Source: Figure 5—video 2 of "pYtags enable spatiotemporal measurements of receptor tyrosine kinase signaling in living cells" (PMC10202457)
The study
The authors build "pYtags". A chosen receptor carries a tyrosine motif on its C-terminal tail; a fluorescent tandem SH2 reporter, free in the cytosol, is designed to bind the motif once it is phosphorylated. Reporter levels in the cytosol and at the membrane are the readout.

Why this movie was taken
To follow two receptors in the same cells using two different tag/reporter pairs. Live NIH3T3 mouse fibroblasts co-express both pairs and are treated with EGF (100 ng/mL). Left panel, labelled EGFR (VISH2/SLP76): Clover-VISH2, reporting on SLP76-tagged EGFR. Right panel, labelled ErbB2 (ZtSH2/CD3E): iRFP-ZtSH2, reporting on CD3ε-tagged ErbB2, a receptor with no ligand of its own that must pair with another ErbB family member. Both panels are greyscale spinning-disk confocal views of the same field and show the reporters, not the receptors. The printed clock runs from 00:00 to 07:20 (apparently min:s); the exact moment of EGF addition is not marked in the frames supplied. Scale bar 20 µm.

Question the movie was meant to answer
Does the distribution of each reporter change after EGF, and how do the two compare over time in the same cell?

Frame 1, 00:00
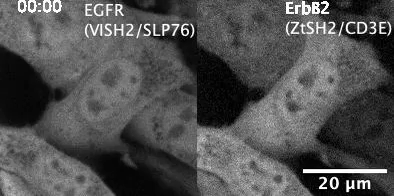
These fibroblasts are at rest: neither receptor is holding a detectable pool of reporter at the plasma membrane. In the central cell, Clover-VISH2 and iRFP-ZtSH2 both spread through the cytosol with no bright rim at the cell edge. Both also fill the nucleus, where the dark patches are probably nucleoli that largely exclude them, as expected of free, soluble proteins small enough to pass nuclear pores. The receptors themselves are unseen.

From other work, EGF binding drives EGFR to dimerise, and the paired kinases phosphorylate tyrosines on each other's tails. ErbB2 binds no ligand but is held in a dimerisation-ready shape, so EGF can engage it through a partner such as EGFR. Here each tail carries its own tag: phosphorylated SLP76 motifs should capture VISH2, and phosphorylated CD3ε motifs should capture ZtSH2. Receptor activation should therefore pull each reporter out of the cytosol to the membrane, and the experiment asks whether both move, and in what order.

Expression differs between neighbours: the cell to the right of the central one contains clear VISH2 but little ZtSH2. Each cell is thus best compared with its own starting state, and faint basal binding could be hidden beneath the free pool.

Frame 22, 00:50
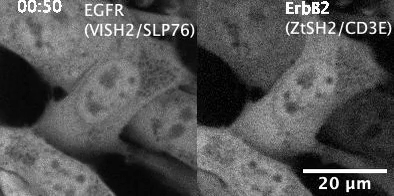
Neither receptor has yet recruited a clear pool of reporter. In the central cell, both Clover-VISH2 and iRFP-ZtSH2 still fill cytosol and nucleus through 50 s, and their levels in both compartments stay flat, without the rim and cytosolic depletion that widespread tag phosphorylation should produce. Because the moment of EGF addition is unmarked, this could be a pre-stimulus baseline or the delay while ligand reaches and activates the receptors. In other cells, EGF-driven phosphorylation rises within tens of seconds and peaks by about 1.5-2 min (PMC4841779), so I lean toward the baseline.

The central cell's border with its right-hand neighbour gains no reporter during this interval. VISH2 does look slightly brighter and crisper after the first image, but equally so in every cell, so this is not receptor binding. The dark mottling beside that border is probably organelles excluding the reporter.

One small movement is visible: a VISH2-filled protrusion in the gap below the right-hand neighbour shrinks by 50 s, probably the ordinary edge turnover of an unstimulated fibroblast.

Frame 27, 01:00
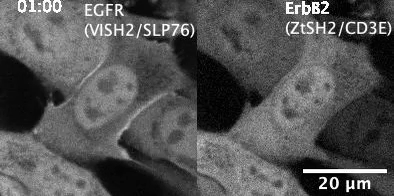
EGFR has now become phosphorylated on its SLP76 tag: between one image and the next, 10 s apart on the clock, Clover-VISH2 leaves the central cell's cytosol and gathers in bright lines along its borders with the upper and right-hand neighbours. The whole field shifts by about 1 µm and to a slightly different plane in the same step, as a disturbance from adding EGF might cause. Focus does not explain the rim, however, because ZtSH2 in the same cell gains none, and VISH2 dims in the cytosol while its nuclear level holds. The nucleus now outshines the cytosol, probably because its VISH2 must exit through nuclear pores, which is slower than diffusing to the membrane.

ErbB2 shows no matching response: ZtSH2 forms no clear rim and still fills the cytosol. Its activation may lag, involve fewer receptors, or be harder to detect in this noisier channel, so the order is only provisional.

The lower-left cell keeps a full VISH2 cytosol, perhaps because it has less tagged EGFR. Where cells touch, the rim could include both membranes, but the central cell's depletion shows that it contributes. This abrupt onset supports the baseline reading at 00:50.

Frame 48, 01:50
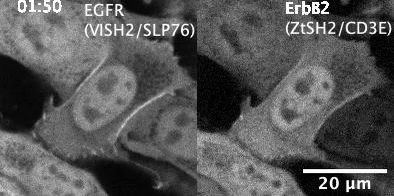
ErbB2 now joins the response: its CD3ε tag is being phosphorylated, and ZtSH2 leaves the central cell's cytosol for the membrane. The nucleus increasingly outshines the cytosol from about 01:20, and by 01:40-01:50 a faint rim lines the border with the right-hand neighbour. That neighbour contains little ZtSH2, so the rim belongs mainly to the central cell. EGFR stays phosphorylated meanwhile, with its VISH2 rim sustained.

ErbB2 thus appears to trail EGFR by tens of seconds, as expected if ligand-bound EGFR must first engage it. The reporter itself may account for part of this: in the paper's companion movie with either tag on EGFR (Figure 5—video 1), ZtSH2 needs roughly 20-40 s longer than VISH2 to empty the cytosol. Fewer tagged receptors or channel noise could also delay detection.

The cells are also remodelling their edges. From about 01:20 the central cell's lower and left margins become jagged, with small protrusions and bright VISH2 spots, and the right-hand neighbour pushes out a VISH2-filled lobe along its lower margin. In other cells, EGF drives Rac-dependent actin protrusion, which is probably the case here. The spots could be folded membrane rather than receptor clusters.

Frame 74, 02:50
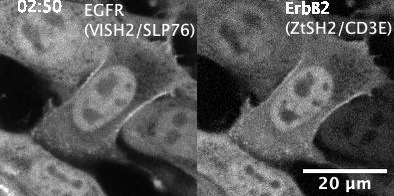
ErbB2 activation is still building while EGFR's has levelled off. In the central cell, ZtSH2 keeps leaving the cytosol, and from about 02:20 its rim sharpens along the right-hand border, with a first trace along the upper end of the upper neighbour's border, so more CD3ε tags are probably phosphorylated. Nuclear ZtSH2 stays high, so it is the cytosolic pool that supplies the membrane first.

The VISH2 rim holds nearly the same brightness. It stands out less on the right-hand side by 02:50 mainly because that neighbour's VISH2-filled lobe has filled in beside it, brightening the cytoplasm against the border; along the upper neighbour's border the rim is undiminished. The central cell's cytosol remains well below its nucleus. EGFR's phosphorylated surface pool therefore shows no clear loss, and no vesicle wave marks internalisation.

The lower margin keeps remodelling: its sharp VISH2 spots fade into a softer edge, while ZtSH2 spots appear there from about 02:30. These could be membrane folds holding active ErbB2, or early vesicles. The neighbour's advancing lobe is probably part of the same EGF-driven spreading.

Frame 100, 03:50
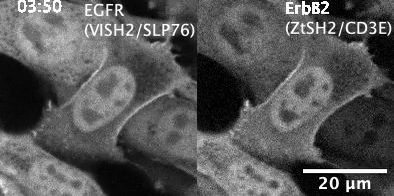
Both receptors now hold their reporters at the central cell's membrane. ErbB2's response has strengthened clearly: the ZtSH2 rim now runs along much of the upper neighbour's border, where it was barely traceable a minute earlier, while the rim facing the right-hand neighbour persists. EGFR also stays active, with VISH2 crisp along both borders and the cytosol still depleted.

Nuclear ZtSH2 starts to fall, by nearly a tenth, while neighbouring cells keep their brightness, so this is not bleaching. Reporter is probably leaving through nuclear pores to replace what the membrane has captured. Nuclear VISH2 hardly changes.

Sustained binding does not mean static receptors. Kinases and phosphatases probably keep adding and removing phosphates, with EGF favouring the phosphorylated state; in the paper's EGFR movie (Figure 1—video 1), gefitinib returns ZtSH2 to the cytosol over several minutes. Neither reporter shows a clear inward wave of vesicles here.

The cell keeps remodelling its edge: a protrusion at the left margin brightens in ZtSH2 from about 03:20, the far free edge beyond the nucleus brightens in both reporters, and the lower-margin ZtSH2 spots fade. Folded membrane carrying active receptors would explain this without stable vesicles.

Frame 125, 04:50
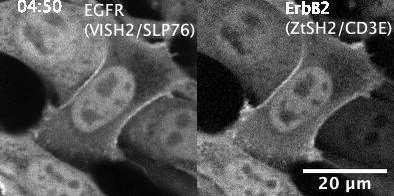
ErbB2's response keeps growing and is increasingly concentrated where the central cell is folding its edge. At the left margin, the single ZtSH2-bright protrusion broadens from about 04:10 into a cluster of bright patches that lasts to 04:50. The lower corner beside the right-hand neighbour also brightens, and the rim along the upper neighbour's border becomes stronger and continuous. Cytosolic and nuclear ZtSH2 both fall further, so the membrane is still drawing in free reporter.

EGFR remains phosphorylated, with VISH2 still lining both borders and depleted from the cytosol, so its response is essentially at a plateau. At the left margin VISH2 brightens too, but less than ZtSH2. Folded membrane should brighten both reporters, which it does; the larger ZtSH2 gain may mean that active ErbB2 is enriched there. In other cells ErbB2 concentrates on membrane protrusions (PMC4194043). Thicker cytoplasm is a poorer explanation for ZtSH2, because its free pool is shrinking while the patches brighten, although ErbB2's response is also rising elsewhere on the membrane.

The patches stay at the edge rather than moving inward, which fits ruffling better than endocytosis.

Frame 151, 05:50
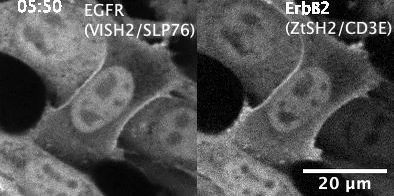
ErbB2's response now spreads along the central cell's free left edge while it continues to build at the upper neighbour's border. The ZtSH2-bright patches join from about 05:30 into a band that extends toward the lower-left cell by 05:50, while the lower corner stays bright and cytosolic ZtSH2 keeps falling. VISH2 brightens along the left edge as well, though by less, so membrane folding contributes and local enrichment of active ErbB2 remains possible.

EGFR stays phosphorylated: VISH2 still lines both cell borders, with no clear net loss. Nuclear reporter now distinguishes the two systems. ZtSH2 in the nucleus drops by about a tenth over this minute and stands out less from the cytosol, whereas VISH2's nucleus barely changes and stays just as prominent. Neighbouring cells keep their ZtSH2 brightness, so bleaching is an unlikely cause; nuclear ZtSH2 is probably draining through the pores to new membrane binding sites.

In the right-hand neighbour, small VISH2 spots become clearer beside the nucleus from about 05:10. They could be endosomes carrying phosphorylated EGFR, but I cannot trace them from the membrane. The central cell still shows no obvious vesicle wave.

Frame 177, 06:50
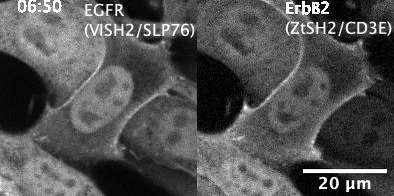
Both receptors stay active while the central cell reshapes its edge. EGFR's VISH2 still lines both cell borders, so kinase activity is keeping pace with phosphatases. ErbB2 has not yet reached a plateau: ZtSH2 strengthens along the lower half of the upper neighbour's border, and its cytosolic and nuclear pools both keep falling. Neighbouring cells hold their ZtSH2 brightness, so the loss is not bleaching, and nuclear VISH2 remains prominent.

The broad ZtSH2 band at the left edge thins from about 06:20 and becomes brightest at the corner beside the upper neighbour. This looks like a ruffle flattening. The remaining narrow edge still stands about twice as bright as the cytosol, so the membrane there has changed shape without losing its active ErbB2. Near the lower-left cell, a short streak sharpens by 06:40-06:50 in both reporters, as a new membrane fold carrying both active receptors would.

The right-hand neighbour gains a thin VISH2 line along its lower margin from about 06:30, probably membrane-bound reporter, while its perinuclear spots fade. That weakens my endosome suggestion, although a slight focus change could contribute, since fine structures emerge in several places together.

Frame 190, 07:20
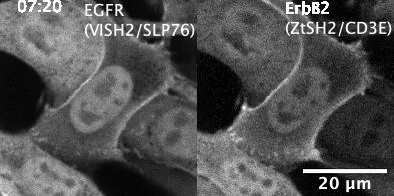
Both receptors are still signalling as the movie ends. VISH2 and ZtSH2 line the central cell's two borders with little change over these last 30 s, so EGFR phosphorylation has outlasted its onset by more than six minutes.

The main change is at the cell's edge. The streak beside the lower-left cell breaks into a few short spots by 07:10-07:20, and fine speckles emerge along the lower margin, clearest in ZtSH2. Small ruffles carrying active receptors would explain this. Early endosomes are possible, but none can be followed inward. ZtSH2 still traces the free left edge as a bright, narrow line.

Nuclear ZtSH2 slips a little further, but the cytosol has fallen alongside it over the preceding minutes, so their contrast is nearly steady. That is what a nucleus slowly emptying into a depleted cytosol would show.

Overall, both reporters move to the membrane in the same cell: VISH2 abruptly, ZtSH2 later and over minutes, and both lastingly. That fits EGFR activating ErbB2. ZtSH2 is somewhat slower than VISH2 even with its tag on EGFR, but there it empties the cytosol within about a minute, so reporter speed alone is unlikely to explain ErbB2's slow build-up; receptor numbers and expression still could.

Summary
EGFR and ErbB2 carry different tyrosine tags, and each phosphorylated tag captures its own reporter from the cytosol. At 00:00 neither receptor holds visible reporter: Clover-VISH2 and iRFP-ZtSH2 fill the central fibroblast's cytosol and nucleus. By 01:00 EGFR's tag has become phosphorylated, because VISH2 lines the borders with two neighbours and the cytosol dims. The nucleus then stands out, probably because its reporter exits slowly through nuclear pores.

ErbB2 follows later and more slowly. ZtSH2 begins leaving the cytosol around 01:20, forms a faint rim by 01:40-01:50, and is clear at the right-hand border by 02:50. Its rim then extends and strengthens along the upper neighbour's border to about 06:50. Cytosolic ZtSH2 falls by about 40% in all, and half of that loss takes until roughly 03:20-04:00. Ligand-bound EGFR probably activates ErbB2 by pairing with it, although the reporters do not show dimers.

Both rims persist to 07:20, so kinases probably keep pace with phosphatases. Meanwhile the cells reshape their free edges, forming small protrusions, probably ruffles, and the right-hand neighbour extends a lobe. No inward wave of vesicles is evident.

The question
Both reporters redistribute from cytosol to membrane, and the movie shows this clearly for the central cell (00:00 against 03:50 and 07:20). The comparison over time is partly answered. VISH2 moves abruptly, is plain at 01:00, and stays near a plateau. ZtSH2 appears tens of seconds later and builds over minutes.

Part of the lag belongs to the reporter: in the companion movie with either tag on EGFR (Figure 5—video 1), ZtSH2 empties the cytosol roughly 20-40 s later than VISH2. Even so, it does so within about a minute there, much faster than here, which favours a genuinely slower ErbB2 response. Those are different cells, so receptor number and reporter expression could still explain the difference. EGF addition is unmarked and the field shifts as the response begins, so absolute delays cannot be measured, and without an untreated control EGF dependence rests on timing. Essentially one cell supports the comparison.

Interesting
1. Nuclear ZtSH2 falls by over a third between 02:20 and 07:20, while nuclear VISH2 falls by about a tenth. Neighbours keep their ZtSH2, so bleaching is unlikely. Nuclear ZtSH2 also drains when its tag is on EGFR (Figure 1—video 1 and Figure 5—video 1), so this probably reflects the reporter and tag rather than ErbB2: more binding sites, tighter binding or faster nuclear exit. I am confident of the loss, not its cause. Photobleach each reporter's nuclear pool to compare exchange rates, with unstimulated controls.

2. ZtSH2 brightens at the free left edge more than VISH2 (05:50). The band then narrows, but the edge stays about twice as bright as the cytosol to 07:20. Active ErbB2 may concentrate in ruffles, but VISH2 brightens there too, so folding contributes. Low confidence. Image both tagged receptors and a membrane marker, swap the tag pairs, and inhibit Rac.

3. The upper and lower-left neighbours keep much more cytosolic VISH2 than the central cell (01:00, 07:20). They may have less tagged EGFR, more reporter, or weaker activation. I am confident of the difference, not its cause. Measure receptor and reporter levels per cell, then compare depletion across EGF doses.

